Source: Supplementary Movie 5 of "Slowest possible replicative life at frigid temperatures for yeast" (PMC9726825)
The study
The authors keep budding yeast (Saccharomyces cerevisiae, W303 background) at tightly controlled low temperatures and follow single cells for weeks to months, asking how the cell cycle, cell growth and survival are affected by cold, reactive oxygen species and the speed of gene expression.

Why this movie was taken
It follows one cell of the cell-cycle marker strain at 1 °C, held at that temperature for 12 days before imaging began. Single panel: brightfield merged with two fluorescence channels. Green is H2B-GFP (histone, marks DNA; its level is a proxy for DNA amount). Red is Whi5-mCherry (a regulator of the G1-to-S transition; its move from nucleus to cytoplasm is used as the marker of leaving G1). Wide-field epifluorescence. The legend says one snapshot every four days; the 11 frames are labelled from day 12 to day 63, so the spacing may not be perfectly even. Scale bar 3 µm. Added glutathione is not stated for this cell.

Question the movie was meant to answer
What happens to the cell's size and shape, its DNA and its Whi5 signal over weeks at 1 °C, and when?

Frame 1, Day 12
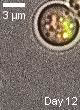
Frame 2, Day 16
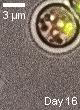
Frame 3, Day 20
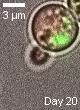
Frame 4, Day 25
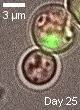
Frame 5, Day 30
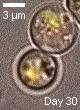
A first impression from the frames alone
Total volume rises almost linearly through G1, budding, division and the second G1, with no speed-up when cell mass and nuclei double. Seen: treating the outlines as spheres, the noted diameters give about 92 µm³ at day 12, 140 at day 20, 185 at day 25, 209 at day 30, 323 at day 47, 361 at day 55 and 389 at day 59. That is roughly 6 µm³ per day on average, with intervals scattered between about 4 and 9. Exponential growth between the same end points would predict about 160 at day 30 and 270 at day 47, below what is seen, whereas a straight line predicts about 205 and 313. Inference: growth per unit volume fell several-fold while absolute growth stayed roughly constant, and doubling the nuclei did not double it. A fixed capacity, such as secretion, wall synthesis, nutrient supply or a declining ribosome pool, may limit growth at 1 °C. The mother and daughter growing by similar proportions does not mean that the pair grows exponentially. Each outline is good only to about a tenth of the volume, and this is one lineage.

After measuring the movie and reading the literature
Cold yeast pair grows near-linearly, not exponentially
In the one dividing yeast lineage filmed at 1 °C, mother plus daughter gained about 6 to 8 cubic micrometres a day for seven weeks, closer to a straight line than to one steady exponential, but the paper's own curve for cells that never divided is equally straight, so the line says little about division.

What could not be tested comes first. This is one dividing lineage (1 of 1), its first G1 holds two frames, and nothing here measures mass or any limiting factor. Whether growth in the first G1 equals growth of the later pair is therefore undecided: the two-cell rate was at least double in a third of noise resamples.

What is seen: a cell at 1 °C grows, buds, divides, and both cells stay unbudded to the end of the film. Total volume rises from 79 µm³ on day 12 to 356 on day 59 and 442 on day 63. A line (6.5 µm³/day, 5% scatter) beats a single exponential (13%), with either edge definition and with the interpolated or badly focused frames removed. Simulated exponentials never look this linear.

The stronger wording does not hold. Two exponentials, falling from 0.059 to 0.022 per day, fit as well as the line. After day 30 the shapes cannot be separated, and the mother alone slightly favours an exponential. The rate also seems to fall after budding, from 7.7 to 5.6 µm³/day, or 10.0 to 6.2 with the outer edge. So a single exponential is excluded and specific growth dropped about 2.7-fold, but a constant absolute rate is only one description. There is no upward step at division.

The parts are informative. While the bud swells the mother nearly stops (117 to 125 µm³); afterwards she gains about 4 µm³/day and the daughter 2. Growth directed into the bud is ordinary yeast biology.

The most telling comparison is in the paper. Supplementary Fig. 32c plots mean area at 1 °C for cells that did not divide. Read by eye and converted to volume, it is straighter than this lineage: 1.9% scatter for a line, 7.4% for an exponential. Linear volume growth at 1 °C does not need division. At 5 °C without added GSH the paper says doubling slows with age, though not with GSH. Two undivided 5 °C cells in other movies prefer a line over an exponential, one only weakly. No other movie shows a whole lineage.

A fixed capacity shared by the lineage is unlikely once the cells have separated, and is untested. The nearest mechanism in print is growth in long-arrested warm yeast, which turns linear as cells become large and ribosomes decline.

Conclusion: the near-linear curve is real in this lineage, is largely implied by the paper's own data, and is a cold example of known non-exponential growth. What is left as new is one lineage's total, too sparsely sampled to carry a claim about division.

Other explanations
1. Fixed capacity of the whole lineage (about 10%). For: no upward step at division. Against: after division these are separate cells that cannot share an internal capacity, and the mother's rate did not fall when the daughter became a second cell. Untested.
2. Linear rate set by genome number, doubling with two nuclei, as reported in warm yeast (about 10%). For: a two-fold rise from the first G1 is not excluded (33% of resamples). Against: the daughter adds only 2.1 µm³/day, and the pair (6.5) grows 1.4 times the mean non-dividing cell (4.5).
3. Nutrient depletion or other change in the closed well (about 10%). For: it would slow all cells, and rate falls after day 30. Against: Supplementary Fig. 32c shows only mild late slowing. Untested.
4. Outline or focus artefact (about 5%). Against: ranking survives two edges, offsets and dropped frames. It does explain day 63.
5. Volume gain without mass (vacuole swelling, dilution). Not excluded, no mass data; compatible with the best explanation.

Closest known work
Nearest: PMC9726825 (source, opened): same 1 °C experiment; non-dividing cells are near-linear once converted to volume. Left as new: only the total of one dividing lineage.
- PMC6386581 (Neurohr 2019, opened): G1-arrested yeast at 37 °C turn from exponential to linear volume growth above about 200 fL; linear rate is 2.1-fold higher in diploids. Same: linear growth in large cells in long G1. Differs: warm, arrested mutant, rate follows ploidy.
- PMC10130656 (opened): arrested cells go exponential, linear, plateau, with ribosome loss. Differs: warm, no division.
- PMC9217925 (opened): single-yeast mass rises in linear segments in S/G2/M at 30 °C. Differs: mass, minutes.
- PMC6763471 (opened): sigmoidal volume model with bud expansion dominating. Differs: not in the cold, no weeks-long lineage.

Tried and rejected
- Focus artefact as cause of linearity: 1-3 px offsets weaken but do not reverse the preference; dropping days 25, 51 and 63 does not either.
- Noise making an exponential look linear: 0 of 400 simulations per noise level reached the observed gap.
- Rate doubling at day 30 and constant radius growth (rms 9.6%): worse than a line.
- Automatic outline of the day-25 mother failed twice by locking on to an inner ring.
- An earlier worry that the mother's pause rests on the interpolated day 25 was wrong: days 20 and 30 are both fitted.
- Searches for near-freezing growth found no closer paper.

